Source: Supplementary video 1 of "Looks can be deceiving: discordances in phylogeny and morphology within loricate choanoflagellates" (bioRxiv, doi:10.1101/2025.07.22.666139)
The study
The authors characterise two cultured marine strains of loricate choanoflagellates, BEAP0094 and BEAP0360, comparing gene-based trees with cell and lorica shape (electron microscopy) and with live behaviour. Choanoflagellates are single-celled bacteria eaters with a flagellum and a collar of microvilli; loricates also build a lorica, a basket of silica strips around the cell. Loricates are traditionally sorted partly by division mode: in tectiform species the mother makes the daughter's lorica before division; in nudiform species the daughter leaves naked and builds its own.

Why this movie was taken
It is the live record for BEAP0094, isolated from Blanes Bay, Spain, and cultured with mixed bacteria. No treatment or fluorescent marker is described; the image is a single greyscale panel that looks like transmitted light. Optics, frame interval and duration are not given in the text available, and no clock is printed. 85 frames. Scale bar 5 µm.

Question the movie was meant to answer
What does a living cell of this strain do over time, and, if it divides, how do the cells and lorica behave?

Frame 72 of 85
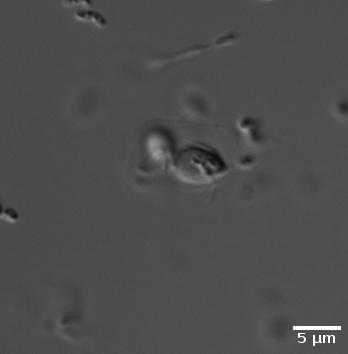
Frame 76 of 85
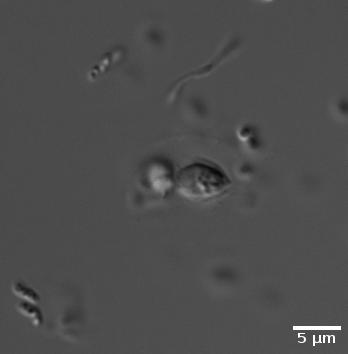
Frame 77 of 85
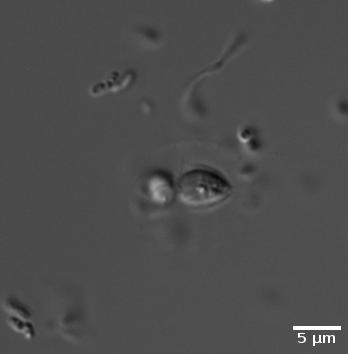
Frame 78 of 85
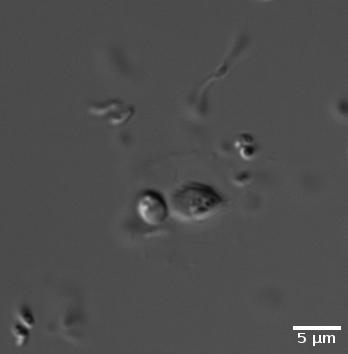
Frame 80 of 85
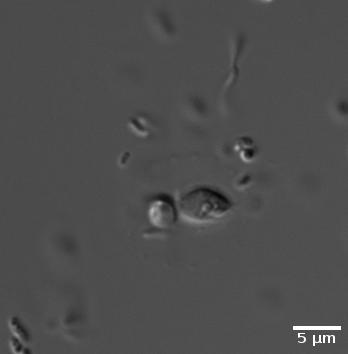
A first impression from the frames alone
Two nested outlines: fine lines hug one sister while the larger lorica arc still stands outside. Lines run along both flanks of the spindle toward its point, most clearly at frames 75-78, and move with the cell. In several of the same frames the wide outer arc remains visible well away from the cell. This could be a second, tight set of strips within the maternal basket, an inner layer or basal chamber of the maternal lorica, or optical fringes. The first reading would favour tectiform division and the second would be compatible with nudiform division, so the origin of these lines is the main unresolved point. The round sister shows no such lines even when sharp.

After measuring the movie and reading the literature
Daughter cell pulls on its pre-made silica basket
In the one division filmed, fine lines hug one of the two sister cells inside the larger basket; the authors already mark this structure as the daughter's own silica basket, built by the mother before dividing, and the movie agrees but does not prove it alone.

What cannot be tested here comes first. There is one division, no silica label and no through-focus series, so the movie alone cannot show that the fine lines are silica, and the first reader's own refuting test cannot be run.

The lines themselves are there. They follow the flanks of the spindle-shaped sister while a faint, wider arc stands away from both cells. They stay sharp when frames are aligned on that cell and smear when they are not. On the lower flank a second bright peak is strong in 4 of 16 frames, weak in 6 and absent in 6, including frames 78 and 79. Its distance from the rim is 0.68-0.78 µm in the strong frames but 0.42-0.99 µm overall, so it is not fixed. The upper lines are seen by eye but not supported by measurement.

Fringes are the obvious artefact. A like-for-like test finds no second peak on the round sister in 0 of 12 profiles, and in 1 of 93 on the other strain's cells. A looser earlier test hit in 19 of 20 profiles on the round sister because it counted neighbours and shading. Fringes are therefore unlikely, not excluded.

The better clue to origin is timing. A dark and bright line pair lies beneath the mother from frame 1, stays in place through cleavage at about frames 22-25, and after about frame 57 rises with the spindle's lower edge. That is what a basket built before division and then taken up would do. The flank peak is not detected at frames 68-71, so continuity to the later lines is inferred. The outer arc could not be tracked automatically while the cell moved about 4 µm.

The source paper settles most of this. It calls the division tectiform and cites this movie. Supplementary Figure 1 comes from the same recording; its arrows mark mother and daughter loricae, and its legend describes costae already formed beneath the cell, their retrieval, and the daughter entering the basket. Panels later than the 85 frames show the daughter outside with a coat while the maternal arc remains. This argues against an inner layer of the maternal basket, which the two-chambered lorica would otherwise allow.

Making the daughter's strips beforehand is known in related species. In Diaphanoeca grandis the daughter carries strips out and assembles later; a second paper gives the general rule. Here the coat seems to be in place before exit, which the authors already say. The observation holds for this one division, the reader's first option is the likely one, and nothing is left as new.

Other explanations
1. Inner layer or posterior chamber of the maternal lorica. For: the mature lorica has a 5.4 µm posterior and a 10.6 µm anterior chamber; I could not track the outer arc while the spindle moved. Against: the lines travel with the cell and the daughter later leaves coated, with the maternal arc left behind. About 4%.
2. Optical fringes. For: the line vanishes at 78-79 and its distance varies 0.42-0.99 µm as pose and focus change; no through-focus test exists. Against: 0 of 12 profiles on the round sister and 1 of 93 in movie 2 show it; the lines part from the cell outline near its tip. About 3%.
3. Microvilli or filopodia along the cell. For: free threads swing at the lower right at 61-75, and the legend names threads and filopodia later. Against: the flank lines keep a curve roughly concentric with the cell. Some individual lines may still be filopodia. About 3%.
4. Nudiform assembly by the daughter after division. Against: line-like material is there before cleavage and the daughter leaves coated. Under 1%.

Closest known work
Nearest is the source preprint (opened): same cell, same reading; nothing is left as new.
PMC6787020 (passages read), Diaphanoeca grandis. Same: division inside the parental lorica; strips for the daughter made beforehand by the parent and carried out on its surface. Differs: the daughter leaves non-loricate and assembles later, whereas here it appears coated before exit.
PMC5046948 (passages read), germanium study. Same: strips are stored at the collar until division, and the daughter inherits a full set and assembles at once. Differs: drug effects and stored bundles, no division movie of this species.
Leadbeater 1979 and Leadbeater and Cheng 2010 are known only from a reference list and were not opened.

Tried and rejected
- High-pass flank test: a bright rim's roll-off alone gives a negative value.
- All-round, sign-blind second-peak test on the round sister: hits of 1.3-21 grey levels in 19 of 20 profiles, against my reading. It counted neighbours, a rod bacterium and bright-to-dark changes; replaced by a same-sign test in clear left and lower-left sectors. The rest of the round sister's outline is untested.
- Same-sign test on the mother: 2 of 20 hits (frames 5 and 20). I read them as the pre-made lines, but they are also hits on a round cell.
- Movie 2: 1 of 93 hits, cause not examined. Sampling used one fixed centre, so some profiles may miss the edge.
- High-pass SD under the mother may include the cell edge; replaced by the kymograph.
- Outer-arc tracking failed twice.
- Segmentation merged the sisters; sizes not used.
- Off-centre profiles at frame 80 (round sister) and movie 2 frame 50 were not used.

